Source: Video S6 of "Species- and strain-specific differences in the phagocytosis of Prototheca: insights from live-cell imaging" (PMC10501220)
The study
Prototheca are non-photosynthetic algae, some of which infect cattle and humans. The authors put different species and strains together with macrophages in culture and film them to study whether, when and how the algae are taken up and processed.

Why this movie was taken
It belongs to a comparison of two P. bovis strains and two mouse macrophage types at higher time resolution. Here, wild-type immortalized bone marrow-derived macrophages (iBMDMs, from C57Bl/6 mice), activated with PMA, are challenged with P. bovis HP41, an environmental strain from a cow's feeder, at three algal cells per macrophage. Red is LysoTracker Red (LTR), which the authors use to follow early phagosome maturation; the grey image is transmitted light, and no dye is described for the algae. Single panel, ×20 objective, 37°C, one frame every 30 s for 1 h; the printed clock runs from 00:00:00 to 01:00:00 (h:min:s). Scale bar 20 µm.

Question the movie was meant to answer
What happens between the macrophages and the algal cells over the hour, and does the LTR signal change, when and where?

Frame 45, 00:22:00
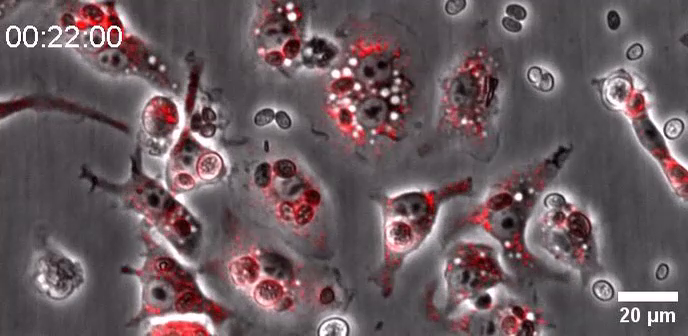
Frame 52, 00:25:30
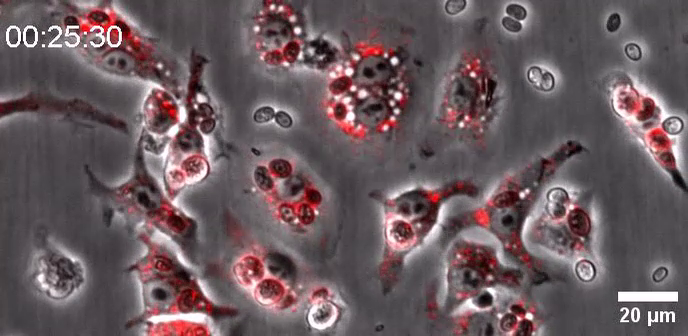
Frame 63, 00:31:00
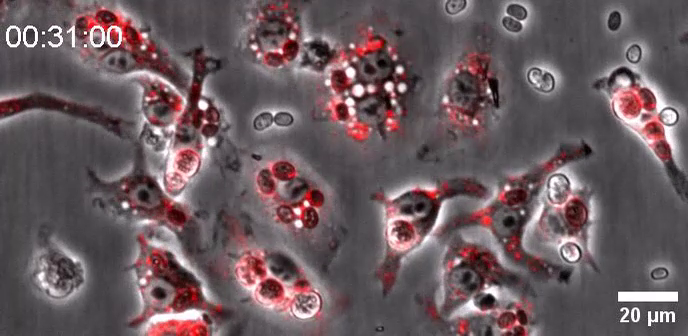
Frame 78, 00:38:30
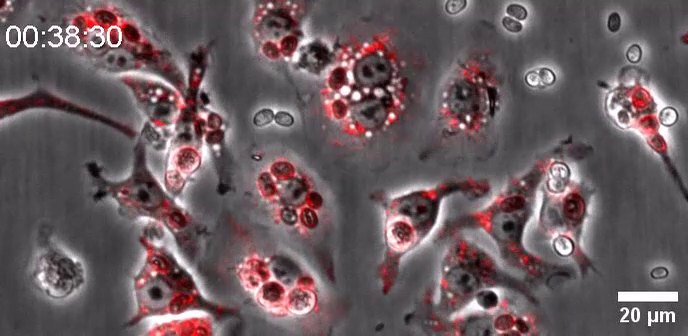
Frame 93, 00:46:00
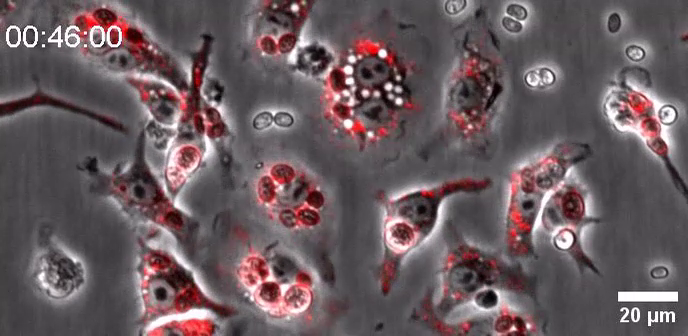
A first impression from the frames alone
An LTR-filled alga breaks into lobes inside a macrophage and the compartment's LTR then disappears. Frames: the large alga is a single LTR-filled body until 35:00, a cluster of round lobes still carrying LTR at 35:30, and mostly grey by 37:00 in a swollen bright region, while neighbouring cargo keeps LTR. The break-up precedes the loss. Before capture this alga showed radial internal partitions. Known: Prototheca multiplies by rupture of a mother wall around daughter cells, and growing Candida can rupture phagosomes. Inference: daughter release in an acidic phagosome mechanically opens or dilutes it, a possible escape route timed by the algal cell cycle.

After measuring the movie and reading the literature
Swallowed alga bursts and its compartment loses acid-dye
In two filmed macrophages, a large swallowed alga suddenly broke into pieces and the acid-marking dye in its compartment vanished within about a minute or two; one of the two macrophages then appeared to die, but whether the compartment's membrane tore was not tested.

The claim that a membrane tore cannot be tested here: these files hold no damage, viability or pH-independent dye. What follows rests on two events.

The first reader's observation holds. In Video S6 a large alga with a rosette-like, partitioned interior floats free at first, is caught by the elongated macrophage at the right edge, and fills with LysoTracker Red. At frame 71 it is one round body; at frame 72, thirty seconds later, a lobed cluster still carrying dye. The signal then falls from 121 to 64, 33 and 24 in successive frames and to about 18. Measuring only dark pixels, where red cannot be clipped, gives the same course. Focus, field brightness and drift are steady. Two neighbouring algae in the cell keep their dye at that time, though both decline slowly later, and the ruptured area reads 35 again by frame 88.

Lobing alone is not enough. In another macrophage a cluster already lobed before uptake stays dye-positive to the end. What goes with the loss is sudden break-up inside a mature compartment.

One repeat was found, in Video S1 (HP40, J774A.1). An ingested alga breaks up between frames 104 and 105 and its dye drops from 146 to 53 in the same interval, so order is not resolved there. The other alga keeps its signal for two frames, then loses it from frame 107; the macrophage blebs and clears by frames 108-110. So loss followed break-up in 2 of 2 events and apparent host death in 1 of 2. At least three other large ingested algae did not burst in view. S2 gave no event but few suitable algae; S5 was untestable; S7 and S10 use another dye.

My reading is that a multi-celled alga ruptures in an acidic phagosome, which then loses acidity or integrity. Break-up and dye loss are seen; a tear is inferred, and dilution or fusion with the adjacent bright vacuole would also lower the dye. Whether living daughters are released or a dying alga is lysed is open: both bursting algae were dye-filled beforehand, and the paper reports about 20% recovery of P. bovis. An escape route timed by the algal cycle is not supported; in the main movie the pieces stay in the cell.

The paper scores only when dye arrives and does not mention its loss, algal break-up or host lysis (text; Fig. 3; Fig. S2, only partly legible). The nearest opened paper shows expanding Candida hyphae rupturing phagosomes, with the leakage test missing here. An abrupt break-up of an ingested alga is a new case of that known kind.

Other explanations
1) The host lyses the alga; pieces are dead or dying protoplasts. For: both bursting algae were LTR-filled, not just haloed, while an intact large neighbour kept a darker centre; the paper reports about 20% recovery of P. bovis. Against: partitions existed before uptake in the main event, which does not exclude it. 0.45; compatible with a membrane breach.
2) Dilution or neutralisation without a tear: fusion with the phase-bright vacuole capping the alga in frames 63-71, which changes at 72, or release of algal contents. For: the area swells and brightens. Against, weakly: whole-cell failure follows in S1. 0.3.
3) Reopening to the medium or partial expulsion. Against: lobes stay inside the cell outline to frame 121. 0.07.
4) Several already separate algae moving apart. Against: one round body until frame 71. Also a cluster lobed from frame 9, before uptake, still reads 54-81 through frames 40-118, so lobing alone does not remove LTR. 0.03.
5) Focus, clipping or bleaching. Against: dark-pixel measure, flat field values, bright neighbours. 0.02.
6) Host death first. Main: neighbours keep LTR. S1: neighbour loss follows the rupture by 1 min, but early host damage could still have triggered both. 0.07.
(Rivals overlap, so the figures do not sum to 1.)

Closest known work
Nearest opened: PMC6134096 (keyword passages). Candida albicans hyphal expansion stretches the phagosome, giving transient proton leaks, then irreversible rupture with loss of sulforhodamine and acidity, without macrophage lysis at 4 h. Same: an expanding or changing pathogen ends an acidic phagosome. Differs: they tested membrane leakage with an impermeant dye, I could not; there it is slow hyphal growth, here an abrupt break-up within 30 s. Left as new: this in Prototheca, two events.
PMC13462806 (not opened, abstract): ruptured, not intact, Coccidioides spherules trigger IL-1beta.
PMC6021110 and PMC2920849 (not opened): Cryptococcus phagolysosome permeabilisation; phagosome emptying.
PMC10501220 (source, opened): does not report it. Two Prototheca searches returned no report of it in the openly licensed literature searched.

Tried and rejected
Saturation, focus change, drift, bleaching and repeated frames as causes. Blind search for abrupt red drops: other main-movie hits inspected were a retracting arm and a moving red spot. Grey cell at lower left as a further LTR loss: weak red, moving, no clear event. S7 top hits were cells leaving the frame or passing behind the scale bar. S2 drops were small, 18 or less, and not inspected one by one; in S10 one region was inspected and edge hits were not. A crop of a second S1 site was misplaced and showed nothing useful. The S1 background patch itself varies from 22 to 62, so S1 residuals of 24-38 cannot be told from background. Burst frequency per partitioned alga: not measured.

